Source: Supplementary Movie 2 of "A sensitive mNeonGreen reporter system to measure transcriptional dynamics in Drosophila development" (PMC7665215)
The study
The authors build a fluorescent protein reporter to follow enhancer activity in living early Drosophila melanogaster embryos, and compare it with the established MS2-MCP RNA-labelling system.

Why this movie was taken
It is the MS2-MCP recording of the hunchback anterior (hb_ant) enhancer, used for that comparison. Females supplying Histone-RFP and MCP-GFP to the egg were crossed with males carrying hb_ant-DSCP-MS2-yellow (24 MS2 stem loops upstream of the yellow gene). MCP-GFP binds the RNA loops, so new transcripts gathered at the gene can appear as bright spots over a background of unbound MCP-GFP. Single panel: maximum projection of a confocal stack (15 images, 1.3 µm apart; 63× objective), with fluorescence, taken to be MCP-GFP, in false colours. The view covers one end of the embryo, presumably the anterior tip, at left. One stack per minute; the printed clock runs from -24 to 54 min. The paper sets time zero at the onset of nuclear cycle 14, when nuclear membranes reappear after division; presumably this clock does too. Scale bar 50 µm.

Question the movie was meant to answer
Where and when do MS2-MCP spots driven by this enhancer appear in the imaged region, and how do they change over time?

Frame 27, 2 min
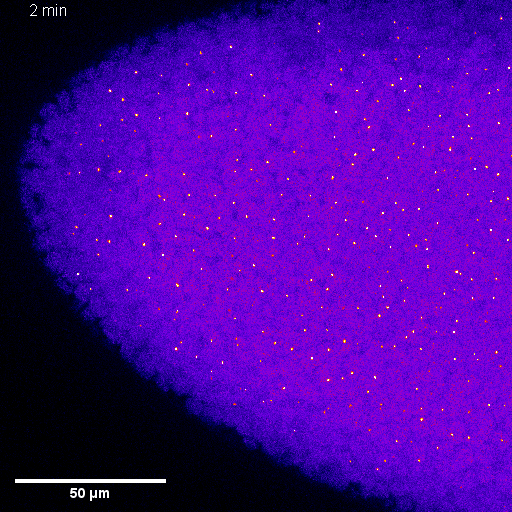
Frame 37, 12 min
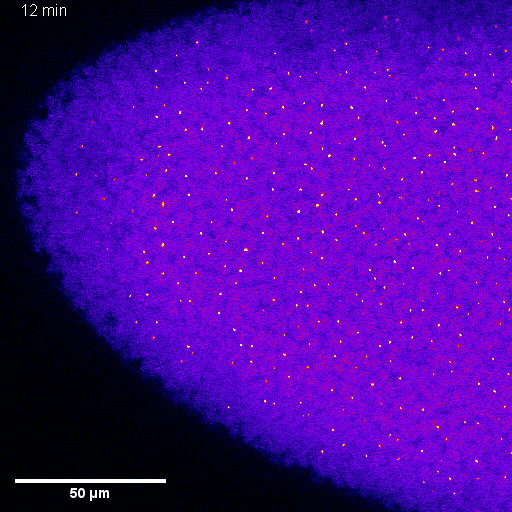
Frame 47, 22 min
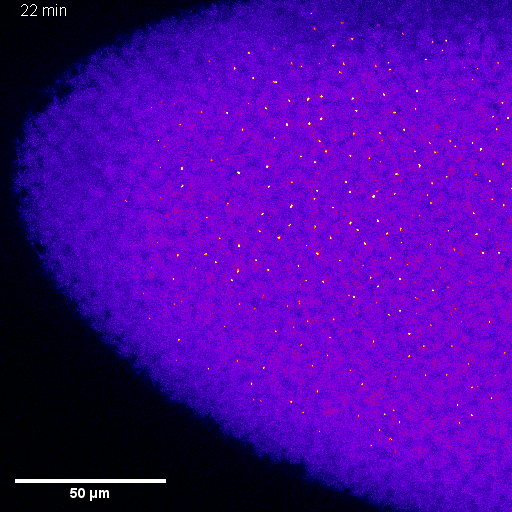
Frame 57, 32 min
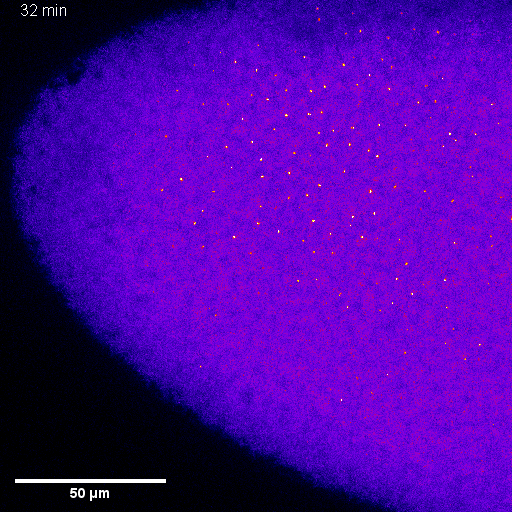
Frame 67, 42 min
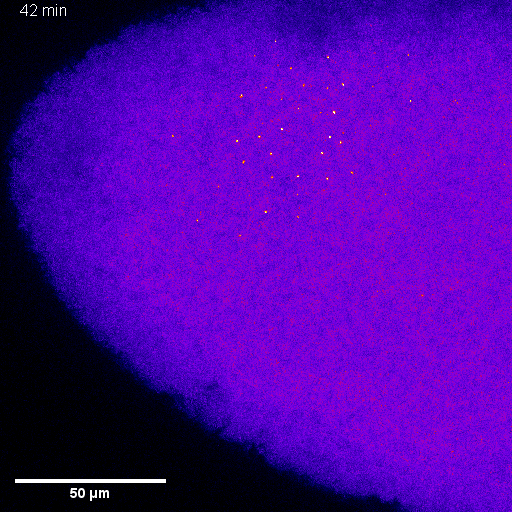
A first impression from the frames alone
The flank that enters cycle 14 transcription last is the first to leave it. Seen: just before cycle 14 the last cycle 13 spots lie mainly far from the pole on one flank (-7 min). At 0 min that area is still sparse while the rest has restarted. From about 16-22 min the same flank starts losing spots, and by 36-42 min it is almost empty while the other flank still transcribes. Inference: its active window is shortened at both ends, so a timer that simply runs from each nucleus's own mitosis would predict the opposite order of shutdown. An anterior-posterior Bicoid gradient alone does not predict a flank difference. Dorsoventral input, a local repressor or lower activator occupancy could produce it. Embryo tilt or a deeper imaging plane on that flank could exaggerate it.

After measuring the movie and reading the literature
Hunchback reporter shuts off first on one flank
In one fly embryo the hunchback reporter stops transcribing earlier on one flank (possibly the belly side) in 13 of 13 mirror-image region pairs away from the tip, but the matching "late start" is mostly a minute or less and is not shown to be linked to it.

What could not be tested comes first: the file has no histone channel, no orientation marker, no depth and no second MS2 embryo. The one available cross-check, Movie 1, agrees only in part.

The hunchback anterior enhancer is a textbook readout of Bicoid, a gradient from head to tail. The first reader noticed that one flank seemed to start cycle 14 transcription last and stop first. I find the stopping order strong in this embryo, the starting order weak, and their link unproven.

After undoing the false colours, spotless mitotic frames gave at most four detections. Regions of equal background held 152 (upper) and 148 (lower) spots at 9 min, then 119 and 40 at 30 min, and 86 and 4 at 36 min. The lower flank shut down first in 13 of 13 mirror-image pairs away from the tip, by 1.8 to 25.5 min, and at four of four thresholds. The outer edge nearer the pole differed by only 2.3 min. Background stayed flat, which argues against focus loss or bleaching, though a projection cannot exclude depth.

The lower flank started later in just 9 of 13 pairs, usually by less than the one-minute frame interval. Places that ended cycle 13 late restarted late (rho 0.61), which suggests a division wave (inferred). Start did not predict stop once position was removed (rho 0.14), and the tip stops first without starting late. One result favours the reader: ending cycle 13 late goes with stopping early (rho -0.49), uncorrected for position. A single timer counted from mitosis still fits poorly: spans run from about 20 to 47 min.

The early flank may be ventral, judging from outline and resemblance to Movies 1 and 4 (inference). In Movie 1, where gastrulation reveals the dorsal side, reporter growth fails earlier ventrally in 3 of 5 position bins, at 20-35% of egg length (25-30%: 7.0 dorsal and 1.6 ventral per minute at 35 min). At 15-20% the sides are equal and at 10-15% ventral lasts longer, although Movie 2 has its largest gap about there. This lowers my confidence in a general dorsal-ventral order.

The paper describes gradual shutdown and plots MS2 only by head-tail position. Cycle 14 hunchback shutdown is published, as are dorsal-ventral differences in its borders. What remains new is a flank order in one embryo, possibly already contained in published atlases. The mechanism is untested. Timing nuclei from their own mitosis in several oriented embryos would decide.

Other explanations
1. Imaging depth, tilt, focus or bleaching on the lower flank (about 0.15). For: projection hides depth; nuclear-scale contrast, which includes spots, falls faster below (4.1 to 1.8 from 15 to 35 min, against 4.8 to 3.1). Against: equal flat background (53.7-55.0), equal counts and brightness at 9 min, background does not predict shutdown (rho -0.12, P = 0.50).

2. One mechanism compresses the window at both ends (about 0.1). For: cycle 13 end against cycle 14 shutdown rho -0.49; posterior lower edge starts late and stops early. Against: start does not predict shutdown after position is removed; start later in only 9 of 13 pairs; tip stops early without starting late.

3. Geometry: position read along the perimeter (PMC2919471) (about 0.2 as a contributor). For: reported effect on hb boundaries. Against: the largest gap lies near the pole, where that paper finds small perimeter differences.

4. Arbitrary or left-right difference in this embryo rather than dorsal-ventral (about 0.25). For: orientation unmarked and Movie 1 does not match at 10-20%. Against: outline; Movie 1 at 20-35%.

5. Drift out of field (below 0.05). Tip moves about 26 px in 78 min; bins corrected.

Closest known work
Nearest: PMC3639989 (opened, passages): endogenous hb P2 transcription shuts down within minutes in cycle 14 with the Bicoid profile intact. Same: cycle 14 shutdown. Differs: fixed embryos, AP profiles, earlier shutdown, no flank order in passages read. Left as new: only that the order of shutdown differs between flanks, in one reporter embryo.
PMC1794437 (opened, passages): an hb border moves 26 µm dorsally against 11 µm ventrally in stage 5; dynamics vary around the circumference, but it is a border shift.
PMC2919471 (opened, passages): dorsal and ventral Hb boundaries differ by perimeter geometry; not shutdown time.
PMC4302997 (opened, passages): 3D hb mRNA atlas in six stage 5 cohorts; could already contain the pattern; heat maps not viewed.
PMC4532966 (opened, passages): live hb BAC MS2, ventral view to gastrulation; no flank timing in passages read.
PMC5515579 (opened, passages): hb MS2 under Bicoid control; no dorsal-ventral timing found.
PMC6588347 (not opened; listed).

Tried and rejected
Depth/bleach: equal flat background and equal starting spots, not fully excluded. Threshold dependence: 4 of 4 thresholds agree. Start-stop law: no link with position removed, though cycle 13 end against shutdown is -0.49 uncorrected. Movie 4: spots faint and late (0-6 above threshold 15 until about 18 min, then up to 91), unusable for shutdown. Movie 3: signal near background. Movie 1 as a clean replicate: rejected, since 2 of 5 bins disagree. Its crude mRNA estimate turns negative on both sides late on, so it is not used. Seven literature searches gave no direct match.

